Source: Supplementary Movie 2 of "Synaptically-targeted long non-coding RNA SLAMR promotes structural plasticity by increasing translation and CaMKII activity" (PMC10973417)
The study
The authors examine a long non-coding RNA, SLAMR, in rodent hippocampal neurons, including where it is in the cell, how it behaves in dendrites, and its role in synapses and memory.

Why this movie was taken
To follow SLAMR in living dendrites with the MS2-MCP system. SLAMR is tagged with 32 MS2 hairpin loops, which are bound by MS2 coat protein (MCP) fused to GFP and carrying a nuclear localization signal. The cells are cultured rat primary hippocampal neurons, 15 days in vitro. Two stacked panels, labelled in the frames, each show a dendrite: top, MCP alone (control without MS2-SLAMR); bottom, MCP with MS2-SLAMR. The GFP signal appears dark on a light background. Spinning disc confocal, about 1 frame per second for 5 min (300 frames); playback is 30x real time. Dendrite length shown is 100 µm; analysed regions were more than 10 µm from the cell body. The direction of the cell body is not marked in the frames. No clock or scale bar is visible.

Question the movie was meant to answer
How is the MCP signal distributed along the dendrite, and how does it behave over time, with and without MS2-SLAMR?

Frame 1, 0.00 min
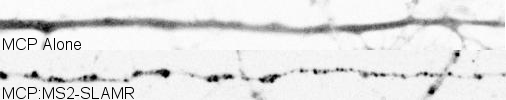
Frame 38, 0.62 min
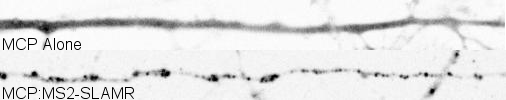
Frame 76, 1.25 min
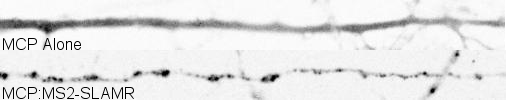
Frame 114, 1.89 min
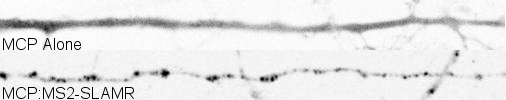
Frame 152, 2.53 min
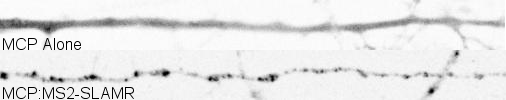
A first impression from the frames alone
A SLAMR granule runs nearly 20 µm at an even, slow pace and passes docked puncta without stopping. The frames show one punctum advancing at about 0.2 µm/s to about 1.65 min and then halting among stationary puncta. Motors usually carry dendritic RNA at near 1 µm/s during runs, interrupted by pauses, so a run this slow and even is unusual. Possible causes (inference) are a large cargo under drag, opposed motors held in steady balance, hitchhiking on a slow organelle, a myosin on actin, or a sliding microtubule carrying the granule. Identity through each overlap with a docked punctum is not certain.

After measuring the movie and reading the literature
RNA granule crawls slowly outward along a dendrite
A bright RNA spot crept about 18 micrometres, probably away from the cell body, at roughly 0.2 micrometres per second and crossed parked spots without a long stop, which is ordinary for these granules and already plotted in the paper.

Some things cannot be tested here: the motor, the carrier, and whether one granule makes the whole trip. The movie has one channel and about one frame per second.

Neurons move RNA along dendrites in granules that run, pause, reverse and park. The first reader saw one SLAMR granule creep nearly 20 µm past parked ones and thought so slow and even a run unusual.

The run is real, in one track of one dendrite. Spot fitting gives 18.5 µm in 93 s, a mean of 0.20 µm/s. No shifted or mirrored copy of its path scores near it, and a search without hand guidance finds it again. Frame and neighbours stay still. Five gaps between parked puncta give 0.18-0.28 µm/s. In the cleanest gaps, simulated bursts with seconds-long pauses seldom look so straight, but two of the five gaps are too noisy to say so. The motion is only roughly even: 6-s speeds run from 0.10 to 0.36 µm/s.

At four of four parked sites the entry and exit lines miss by -3 to +6 s, so there is no long stop, though a brief hesitation is possible. Brightness halves and then recovers. Exchange of material, overlap error or a relay of granules could each do that.

It is ordinary for this reporter. A neighbour covers 12.6 µm at 0.18 µm/s with one pause. Five hand-fitted tracks in Movies 1 and 3 cover 12-15 µm at 0.12-0.33 µm/s, and the search finds segments at 0.16-0.32 µm/s in four of four other movies. The MCP-alone panels give 0 and 1 segments, and planted spots show that the search works there above a contrast limit.

Two results cut the other way. The run is slower than the paper's mean of 0.56 µm/s. And this dendrite gave no segment above 0.6 µm/s out of 161, against 21 of 93 in Movie 1; it may be a slow dendrite, or crowding may hide dim, fast granules.

Supplementary Fig. S2C plots this track beside an anterograde arrowhead. Outward movement is inferred, as that legend does not state where the soma lies. The tallest speed bins in Fig. 2G are labelled ±0.5 µm/s and mean anterograde displacement is about 17 µm. Elsewhere, BDNF and CaMKII granules average 0.13-0.23 µm/s, and bright granules are slow, while Rgs4 reporters average about 3 µm/s.

The premise that dendritic RNA usually runs near 1 µm/s is too narrow. The proposed causes remain guesses. The best reading is ordinary slow granule transport, already in the paper's figure; what is left is only a fuller measurement of it.

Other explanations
1) Relay of several granules at docked puncta: about 0.2. For: twofold brightness change, unresolved overlaps. Against: similar speed on each side, dwells -3 to +6 s. Each gap run is slow either way.
2) Fast steps with pauses averaging 0.2 µm/s: about 0.05 for seconds-long pauses in the cleanest gaps; 2 of 5 gaps have residuals above 0.15 µm and cannot exclude it, and sub-second stepping is open.
3) Drift, dendrite movement or chance alignment: excluded.
4) Hitchhiking on a slow organelle: possible, untested; no marker. Lysosome carriage is known (abstract only).
5) Sliding microtubule or myosin: untested. Neighbouring tracks differ in speed and reverse.
6) Opposed motors or drag on a large cargo: untested.

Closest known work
Nearest: PMC10973417 (source, opened in passages and figures): this track is plotted. What is left is only its measured evenness and docked crossings.
PMC10914971 (opened in passages): MS2 BDNF and CaMKII granules at 0.125-0.189 anterograde and 0.143-0.234 µm/s retrograde; same speed, shorter anterograde distances (3.4-5.3 µm).
PMC3718819 (opened in passages): bright mRNA granules slow, maximum about 0.09-0.11 µm/s in dendrites, dim ones faster.
PMC6639396 (opened in passages): Rgs4 MS2 reporter, unidirectional and interrupted transport; about 3 µm/s and 5-7 µm runs, so faster than here.
PMC10946522 (opened in passages): runs defined above 0.3 µm/s, so most of this run would count as rest.
PMC6890474 (abstract only): hitchhiking on lysosomes.
PMC13739103 (opened in passages): few directional Actb granules in tissue.

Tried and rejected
A first ridge tracker stuck to docked puncta and gave false stops; local fits guided by hand waypoints replaced it, and an unguided search then found the track. The first version of that search crashed. The automatic dendrite mask failed at the label text in Movie 6; those columns were cut off in a check. In the search, the 0.08-0.16 µm/s bin (136 of 161 segments here) includes wobble of parked puncta and is not used as evidence of transport. One short main-movie track had 8 fits and is not relied on.

